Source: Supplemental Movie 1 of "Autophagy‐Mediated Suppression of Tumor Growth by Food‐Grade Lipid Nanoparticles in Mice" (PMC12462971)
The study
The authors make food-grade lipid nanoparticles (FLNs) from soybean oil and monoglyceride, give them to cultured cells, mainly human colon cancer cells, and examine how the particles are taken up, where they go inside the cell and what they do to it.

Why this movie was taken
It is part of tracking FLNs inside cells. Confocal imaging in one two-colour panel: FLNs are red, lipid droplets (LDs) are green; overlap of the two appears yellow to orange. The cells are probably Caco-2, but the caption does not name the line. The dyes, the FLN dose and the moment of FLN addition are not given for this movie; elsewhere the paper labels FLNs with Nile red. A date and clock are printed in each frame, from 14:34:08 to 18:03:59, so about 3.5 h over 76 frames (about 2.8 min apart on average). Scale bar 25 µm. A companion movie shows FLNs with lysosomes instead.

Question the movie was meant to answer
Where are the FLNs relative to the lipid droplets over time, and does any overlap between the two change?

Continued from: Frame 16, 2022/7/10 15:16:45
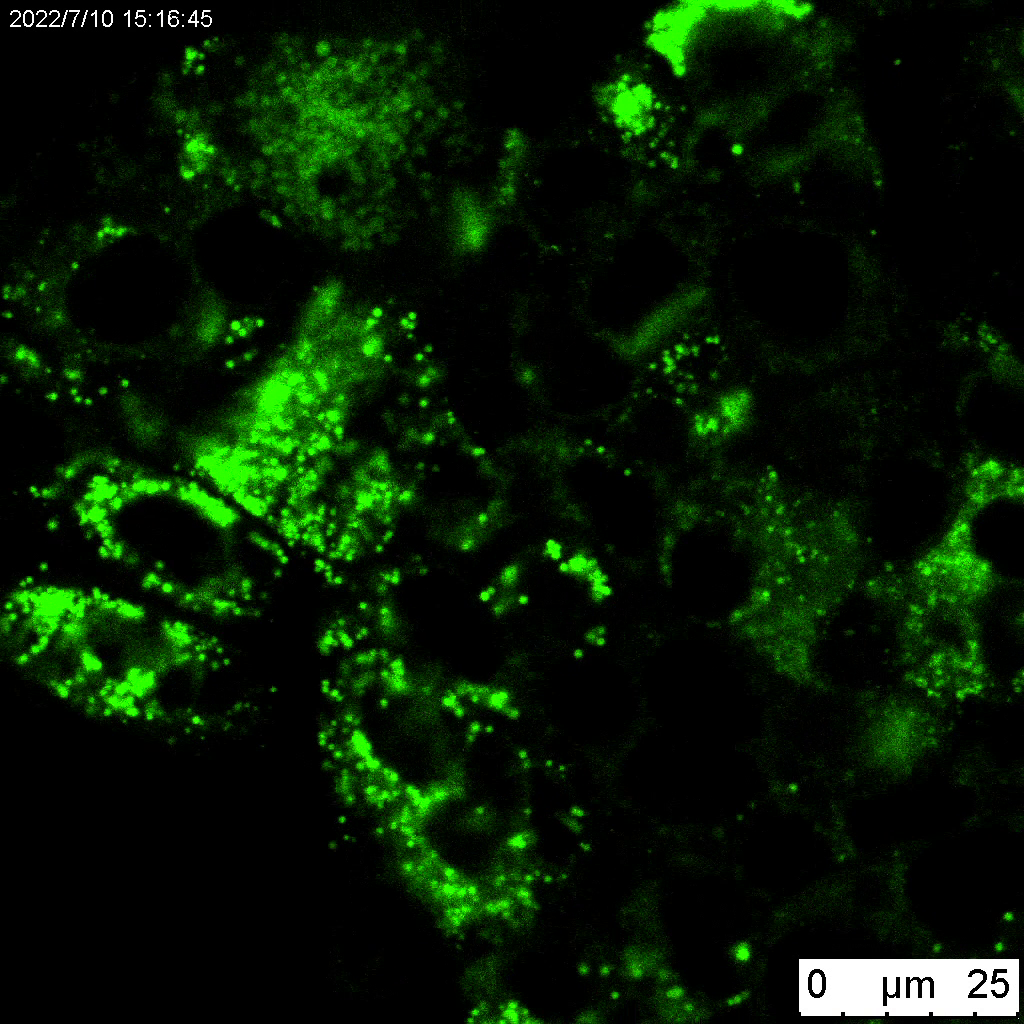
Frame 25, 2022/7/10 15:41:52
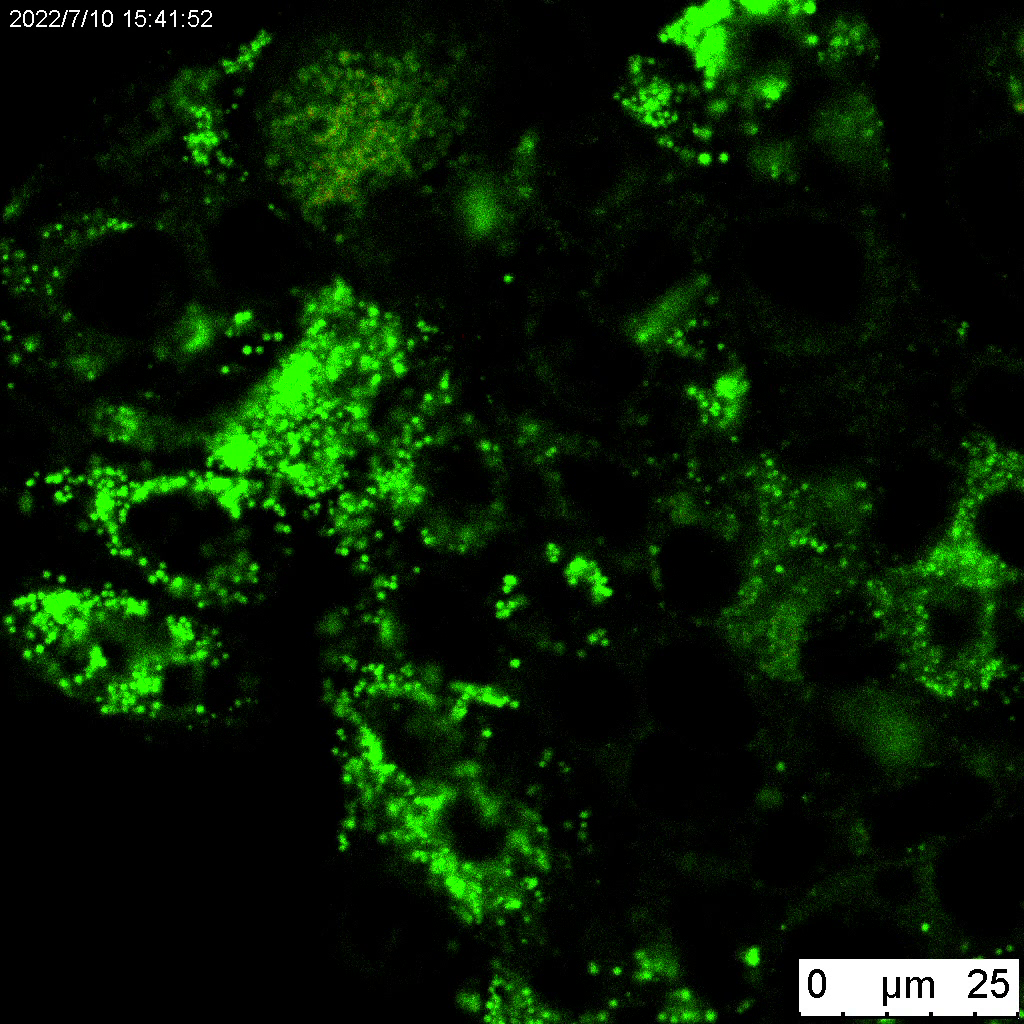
One rounded cell near the edge of the sheet now carries the first convincing FLN signal, just over an hour into the recording. Its interior has been packed from the start with granules of about a micrometre that take the droplet marker weakly, and it is on these that a faint tint at about 15:33 becomes distinct mixed pixels by 15:41. The far brighter droplet stores elsewhere show no such signal, which argues against bleed-through from the droplet marker. The overlap could mean FLNs in endosomes or lysosomes that the marker also stains, or released dye passing into small droplets or membranes; none of these is shown. The cell's rounded shape and early labelling could also reflect a raised or damaged cell meeting particles first.

Its neighbours keep their droplets but shift position. The unstained cleft between the large cell and the oval-nucleus cell narrows until their droplets nearly meet, probably as the cells press together or overlap. Near the sheet's opposite edge, droplet clusters gradually appear beneath a bright arc, through redistribution or a change of depth; new fat synthesis is not required.

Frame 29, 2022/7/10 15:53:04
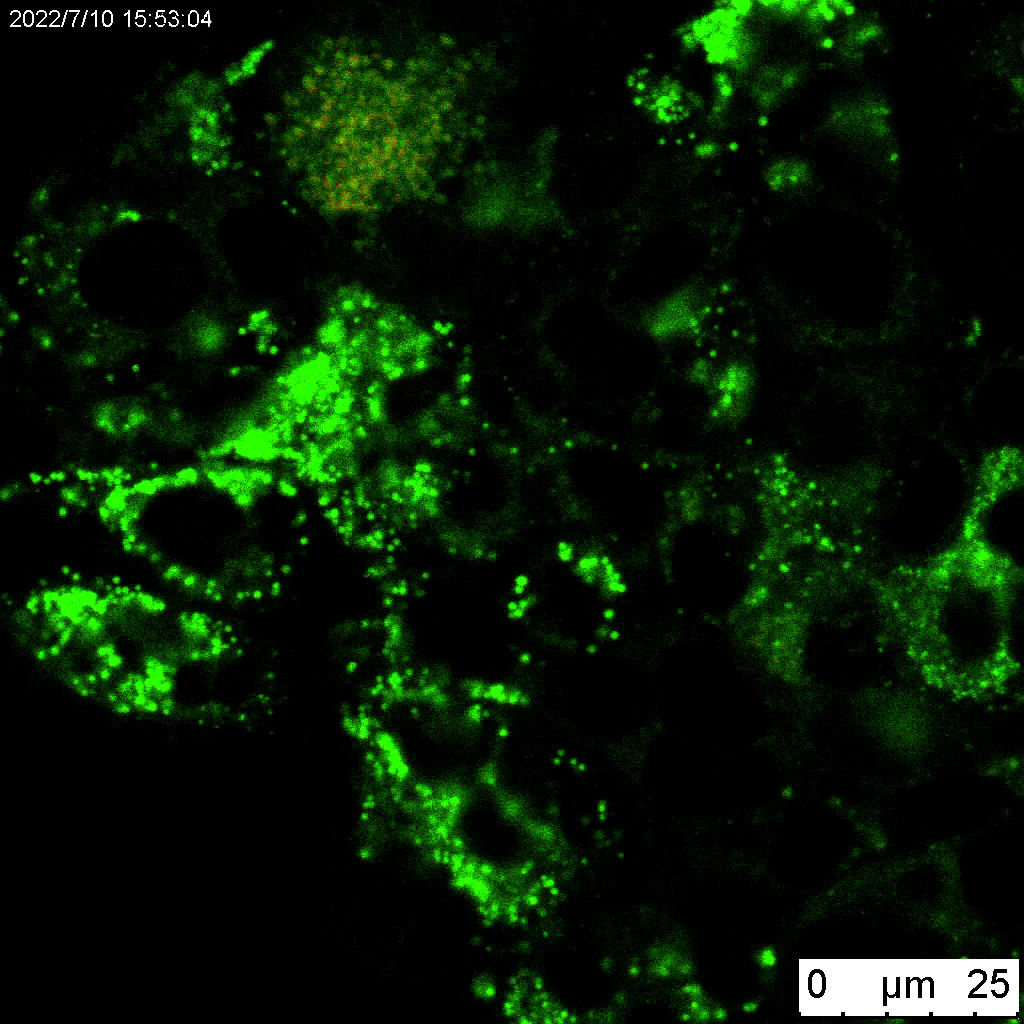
The rounded cell keeps gaining FLN signal while its neighbours' large fat stores still show none, so labelling is progressing cell by cell. The signal follows the granules this cell already held, each about a micrometre across, more and more closely. This fits label collecting in or beside small droplets or endosomes, but at this resolution the overlap does not show that particles have entered droplets. A very faint FLN tint also appears in a dimly stained cell across the sheet, too weak to call uptake yet. The labelled granules carry far less droplet marker than the neighbours' unlabelled droplets, so a large lipid store is not what draws FLN label in; access, cell condition or the identity of the granules may matter more.

Around 15:47 a dark, nucleus-like area opens beside the large cell's store and the oval nucleus clears, probably through a small depth change. A thin unstained line now separates these two cells' droplets, so their near-contact was not mixing.

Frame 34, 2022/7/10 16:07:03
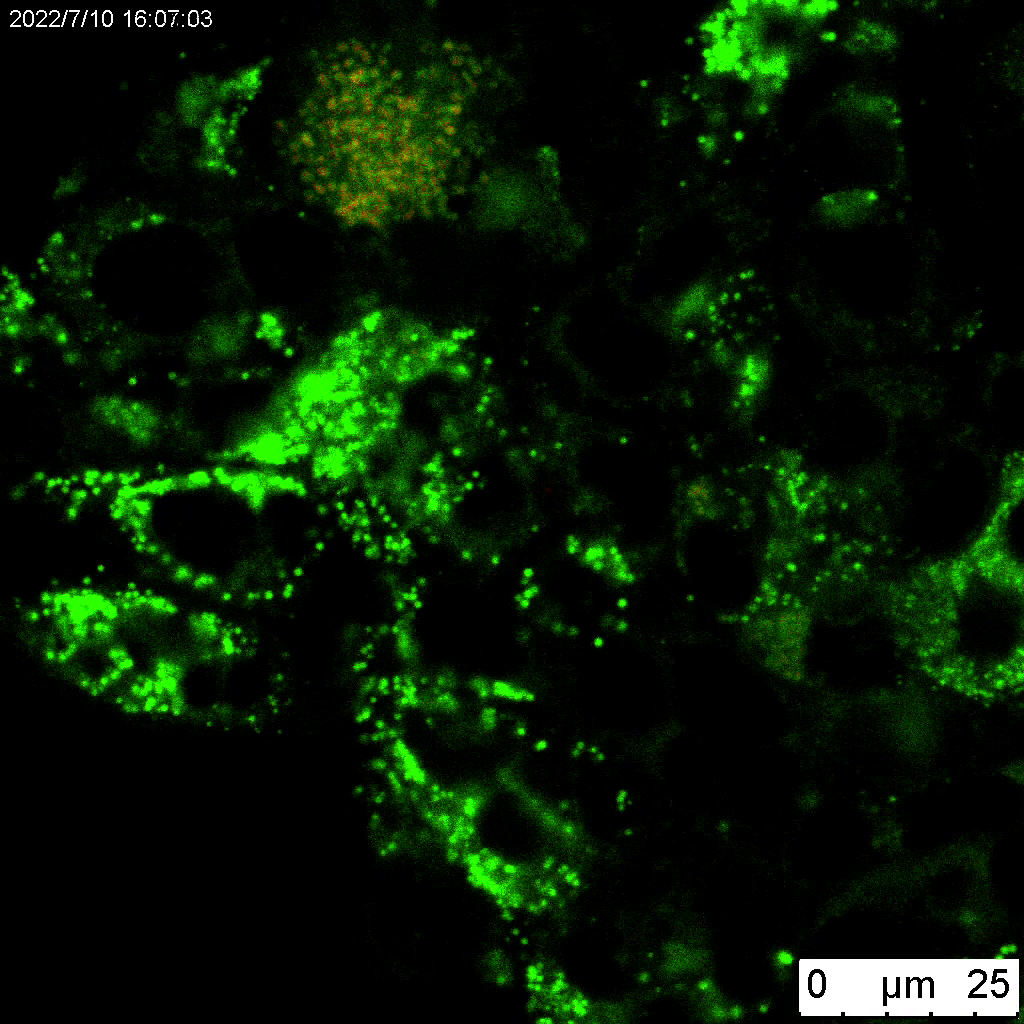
FLN signal is now building in more than one place, although it still avoids the largest fat stores. The rounded cell brightens steadily, and its granules carry mixed FLN and droplet-marker signal almost throughout. The faint tint in the dimly stained cell across the sheet has persisted and become a compact patch beside a dark, nucleus-like area, so it is now better evidence of labelling than I allowed. A small cluster in that neighbourhood also gains mixed signal.

In this dim region, the FLN signal lies in hazy material while the discrete droplets close by show no FLN tint. That suggests the label first gathers in endosomes or membranes that the droplet dye also stains weakly. Partial overlap therefore does not yet show delivery to mature droplets.

At about 15:56 a bright FLN-only speck lies in the cell-free space beside the sheet, in one frame only. It is probably a particle cluster drifting in the medium, and if so FLNs are outside the cells by now. The perinuclear droplet rings and dense stores hold their arrangement as the sheet drifts by about 1.5 µm.

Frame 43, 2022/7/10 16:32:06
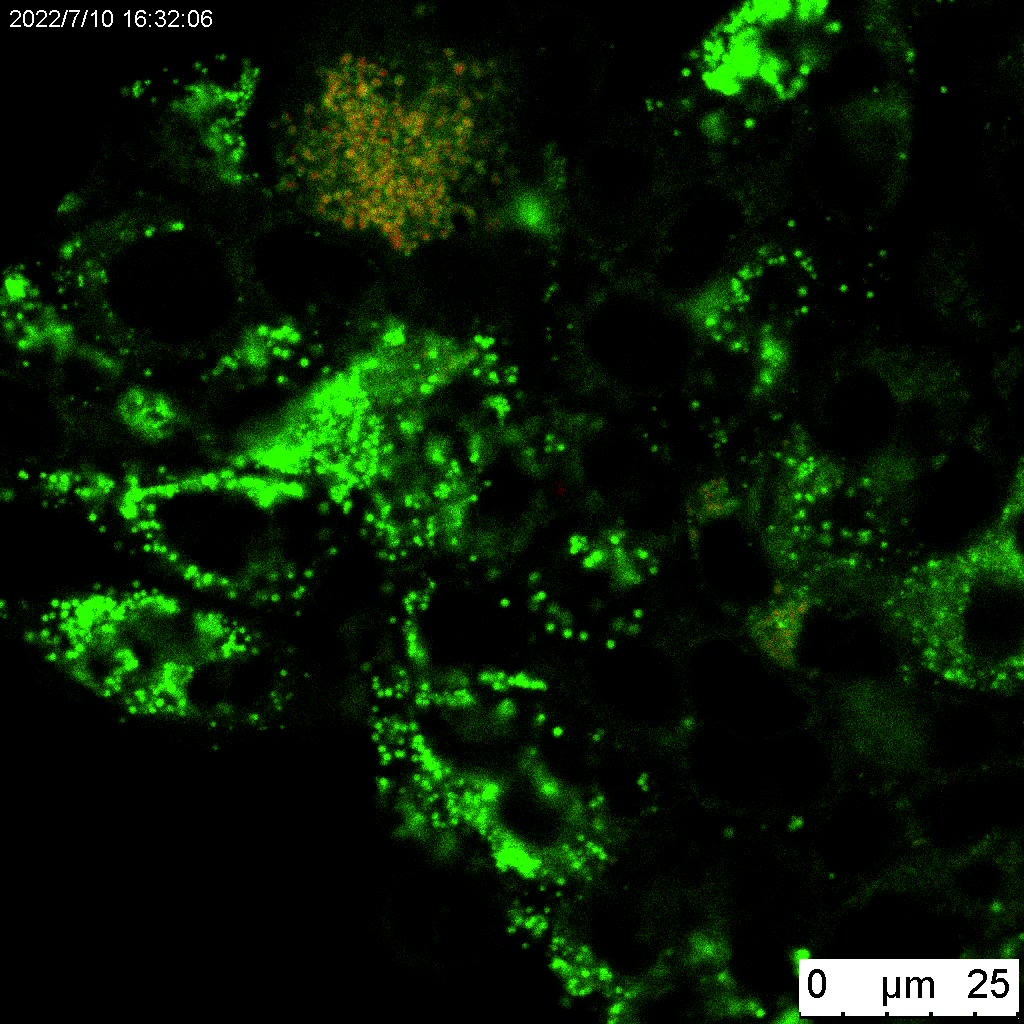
FLN label keeps accumulating in the cells that already had it, and some now appears without any droplet marker. In the rounded cell, FLN-rich granules of about a micrometre stand out against others still dominated by the droplet marker, so the granules have loaded unequally. In the dim region, two patches bordering the same dark, nucleus-like area strengthen and now contain distinct mixed specks. Perinuclear endosomes or lysosomes collecting particles would give this pattern, but so would dye passing into small droplets. This weakens my earlier contrast between FLN-bearing haze and unlabelled beads.

From about 16:18 an FLN-only body stays in a small unstained area near the large cell, and FLN-only specks sit just outside the bright arc-shaped store from 16:20 to 16:29. These are probably particle clusters outside cells or in compartments without droplet lipid. A faint FLN tint also appears in the hazy upper part of the large cell's store, too weak to call uptake.

By 16:20 the beads trailing below that store have gathered into a rounded group, opening a gap to the droplets below, through clustering or a shifting cell margin.

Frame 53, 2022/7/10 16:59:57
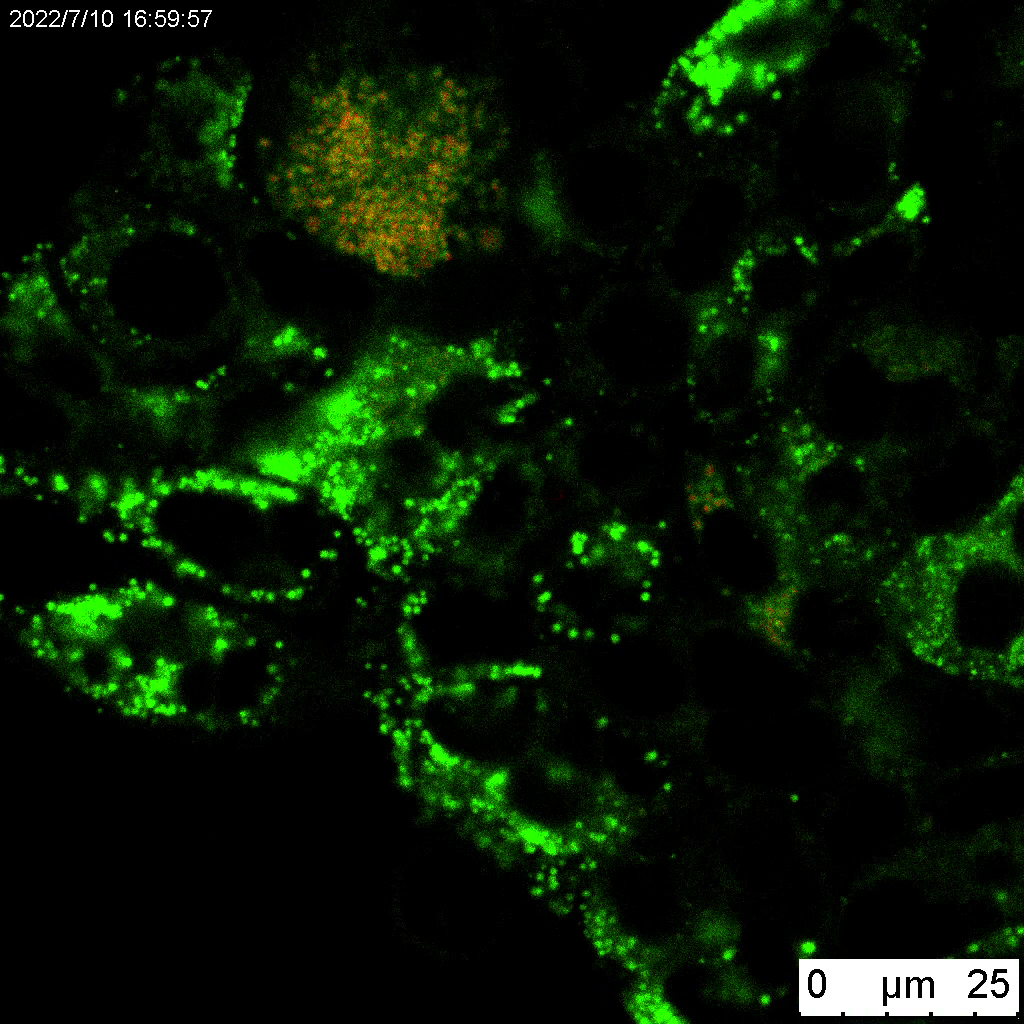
The labelled cells keep concentrating FLN signal into granules, while the brightest droplets still show none. In the rounded cell, more granules become FLN-rich without growing: most stay just under a micrometre, and a few stand apart at its margin. That fits existing compartments loading rather than fusing or swelling. Beside the dark, nucleus-like area, the upper patch now holds distinct FLN-rich specks and the lower one persists, so label is staying near the nucleus. The tint in the large cell's upper haze strengthens and lies between its bright beads, and another dim cell gains a faint one. This favours endosomal retention or transfer into membranes or small droplets, but cannot separate them.

The FLN-only body near the large cell holds its place, then fades by about 16:57, by moving out of the plane or dispersing. FLN-only specks return beside the arc-shaped store from about 16:43 to 16:51.

By 16:51 a compact droplet cluster appears at the end of a beaded strand and stays, through transport or entry into the plane. Between 16:54 and 16:59, dark areas open in the large cell and a loose cluster becomes a ring, too fast for remodelling and probably a depth change.

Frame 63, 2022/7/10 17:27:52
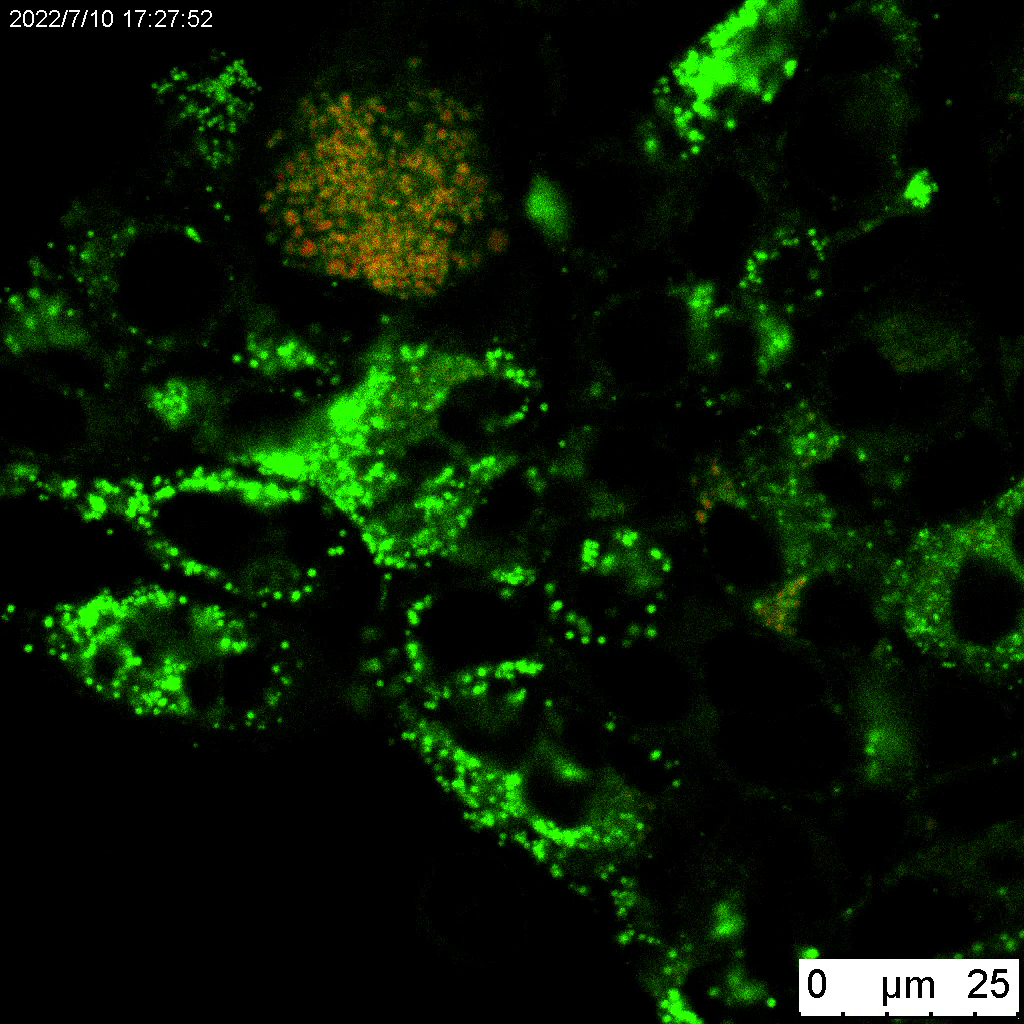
The rounded cell keeps loading FLN label into its granules, while the brightest fat stores remain without it after nearly three hours. More granules are FLN-rich, including near its upper margin, where the droplet marker dominated before. Most are still just under a micrometre across, with a small but growing minority above 1.3 µm. Endosomes or lysosomes accumulating particles would produce this, as would small droplets taking up released dye; general swelling or fusion is not needed. FLN signal peaks in the middle of the granules, so label fills them rather than coating them.

Beside the dark, nucleus-like area, the lower FLN patch persists while the upper one thins around 17:19 and then partly recovers, probably as specks leave and re-enter the plane. FLN specks also become clearer between the bright beads of the large cell's upper store, and a few appear in the haze of a droplet-rich cell at the sheet's lower edge. Label is therefore reaching cells with large stores, but not visibly their large droplets.

The column of beads below the large cell thins and the cleft reopens, so this contact fluctuates. The cluster left of the large cell, blurred at 16:59, sharpens again, so it was refocused and not newly gathered.

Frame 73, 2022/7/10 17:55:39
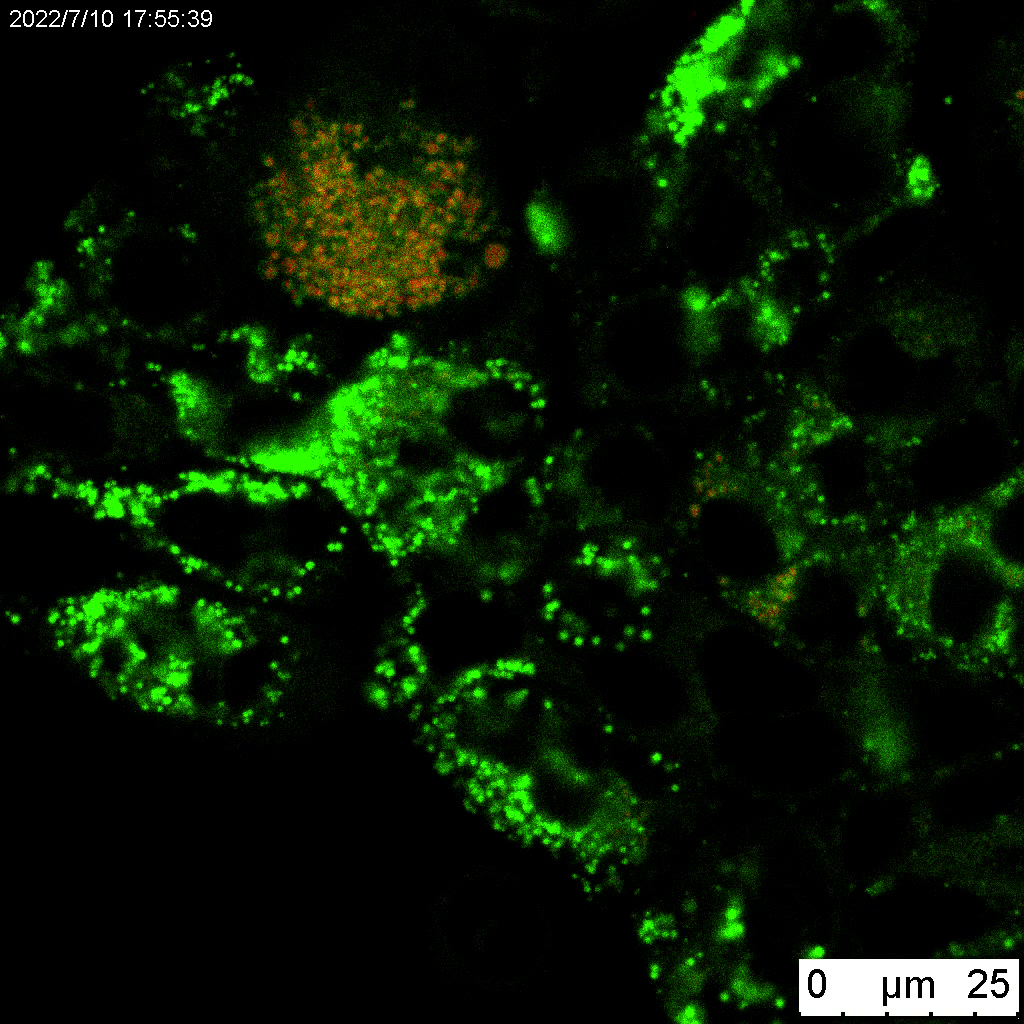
The rounded cell still gains FLN label, and fainter label is spreading among its neighbours, while the brightest droplets still carry almost none after 3 h 20 min. The granules stay mostly near a micrometre, and FLN signal on average peaks at their centres and falls toward their edges, as expected if label fills a compartment or a small droplet rather than sitting on its surface. One granule at the cell's margin is about 2.5 µm wide and holds label right across its interior. It brightens and widens a little as a dark space opens beside it, by loading, swelling or a change of depth; no fusion is seen.

Beside the dark, nucleus-like area, both FLN patches persist and the upper one has regained specks. Specks remain in the large cell's haze and strengthen in the hazy cytoplasm of two droplet-rich cells, one at the sheet's lower edge. From about 17:30 a mixed FLN and droplet-marker body also sits at the far edge of the field, probably carried in by drift or cell movement. Label is thus reaching more cells, though weakly.

Beads below the large cell gather into a cluster from about 17:47, through transport or a depth change.

